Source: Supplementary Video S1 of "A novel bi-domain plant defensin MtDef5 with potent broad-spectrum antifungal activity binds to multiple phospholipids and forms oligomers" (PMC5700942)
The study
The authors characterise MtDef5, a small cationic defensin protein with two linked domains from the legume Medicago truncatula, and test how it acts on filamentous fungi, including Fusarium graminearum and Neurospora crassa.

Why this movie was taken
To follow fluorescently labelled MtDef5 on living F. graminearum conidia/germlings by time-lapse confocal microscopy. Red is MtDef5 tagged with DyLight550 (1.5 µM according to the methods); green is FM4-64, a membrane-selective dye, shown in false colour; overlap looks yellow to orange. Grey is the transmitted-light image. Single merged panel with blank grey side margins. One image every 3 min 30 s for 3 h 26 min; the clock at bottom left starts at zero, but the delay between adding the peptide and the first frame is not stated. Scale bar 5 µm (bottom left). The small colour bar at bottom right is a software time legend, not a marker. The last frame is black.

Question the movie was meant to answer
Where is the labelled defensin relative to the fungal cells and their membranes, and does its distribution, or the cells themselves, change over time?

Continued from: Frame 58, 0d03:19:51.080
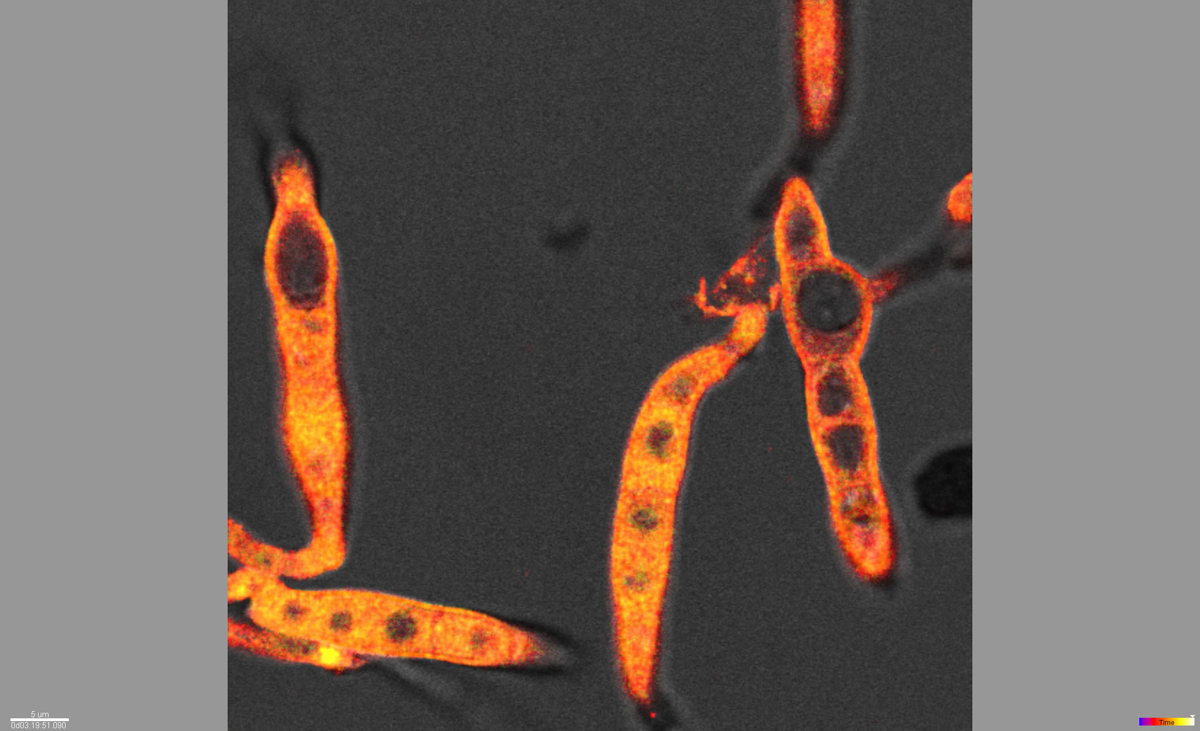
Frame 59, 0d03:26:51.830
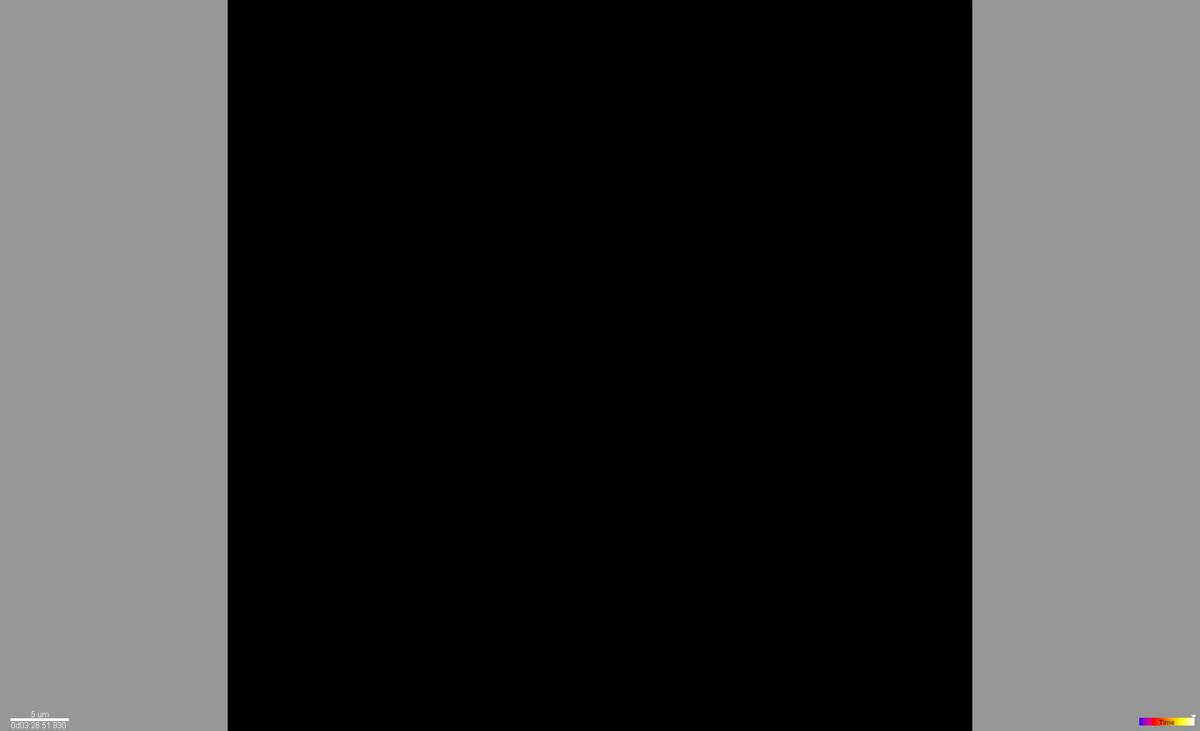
The conidia cannot be followed into this final time point. MtDef5, FM4-64 and the transmitted-light image all vanish together, which marks the end of the recording. Lysis or loss of peptide would still leave the walls visible. Whether the left conidium's end compartment kept shrinking, or its vacuole let MtDef5 in, therefore remains open.

The last informative state, at about 200 min, answers the main question. MtDef5 began mostly at the cell surface and ended inside most compartments, overlapping FM4-64, while the walls kept their outlines. Entry came compartment by compartment, abruptly and with narrowing in some and as a leak over tens of minutes in others, and the right-hand conidium's large vacuoles still excluded the peptide. This fits plasma-membrane permeabilisation after surface loading, with tonoplast failure a variable step. Overlap alone does not prove lipid binding, and without an untreated control or viability marker in this movie, light or dye stress could have contributed and death remains an inference.

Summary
MtDef5, a cationic defensin, probably binds anionic sites in the fungal wall before reaching the plasma membrane, whose barrier sustains turgor and growth. At clock zero, an unknown time after addition, it coated the conidia unevenly while most interiors excluded it. By 49 min the coat was nearly continuous, and several compartments had taken up FM4-64 but little peptide. The lower conidium's large middle compartment filled between 56 and 67 min, and the central conidium's middle compartments at about 70 to 77 min, narrowing by 5 to 7%. The left conidium's third compartment took up peptide from about 88 to 95 min; its vacuoles vanished by 112 min as it narrowed by 8%. The right-hand conidium's two-vacuole compartment leaked gradually from about 112 to 150 min, and its round compartment from about 150 min. The left end compartment, which had swollen while excluding peptide, lost its FM4-64 patches by 196 min, then let MtDef5 in and narrowed by about 8% by 200 min, probably losing turgor. Walls persisted, no germ tube clearly lengthened, and the right-hand conidium's large vacuoles still excluded peptide in the last usable frame.

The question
Partly. MtDef5 starts mainly on the wall and plasma-membrane surface (0 min), accumulates there (49 min), then occupies the cytoplasm of most compartments (140 and 200 min), so its redistribution is clear. Entry with narrowing and vacuolar loss suggests permeabilisation and cell damage. Whether the peptide opens the membrane itself or enters after other damage is unresolved, as is death, without untreated controls or a viability marker here. Wall and membrane lie too close to separate reliably. Overlap cannot prove lipid binding, and spectral bleed-through could contribute to the FM4-64 signal in flooded cytoplasm. The lower conidium's tip tilts out of section, so its label says little about entry. The black final frame adds nothing.

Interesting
1. Neighbouring compartments fail at very different times despite similar peptide coats, some within minutes and others over tens of minutes. Plugged septal pores, perhaps sealed by Woronin bodies, which block pores after wounding in related fungi (PMC5745230), could isolate damage. The asynchrony is clear, the mechanism a guess. Compare a Woronin-body mutant (Δhex1) with wild type, alongside a viability dye.

2. Some vacuoles disappear within about 10 to 25 min of peptide entry, as the compartment narrows, while others remain dark for over an hour. Tonoplast lipids or the entering dose may differ. I am fairly confident of the difference, less so of rupture. Image a tonoplast marker and a vacuolar-lumen dye in three dimensions.

3. The material between conidia begins with mainly FM4-64, shows overlap at 49 min and is mostly MtDef5-labelled by about 84 min. If it is membrane debris, peptide may bind its lipids and displace or quench the dye. The shift is clear, but its identity and cause are uncertain. Test labelled MtDef5 on FM4-64-stained liposomes of defined lipid composition, with single-label controls.

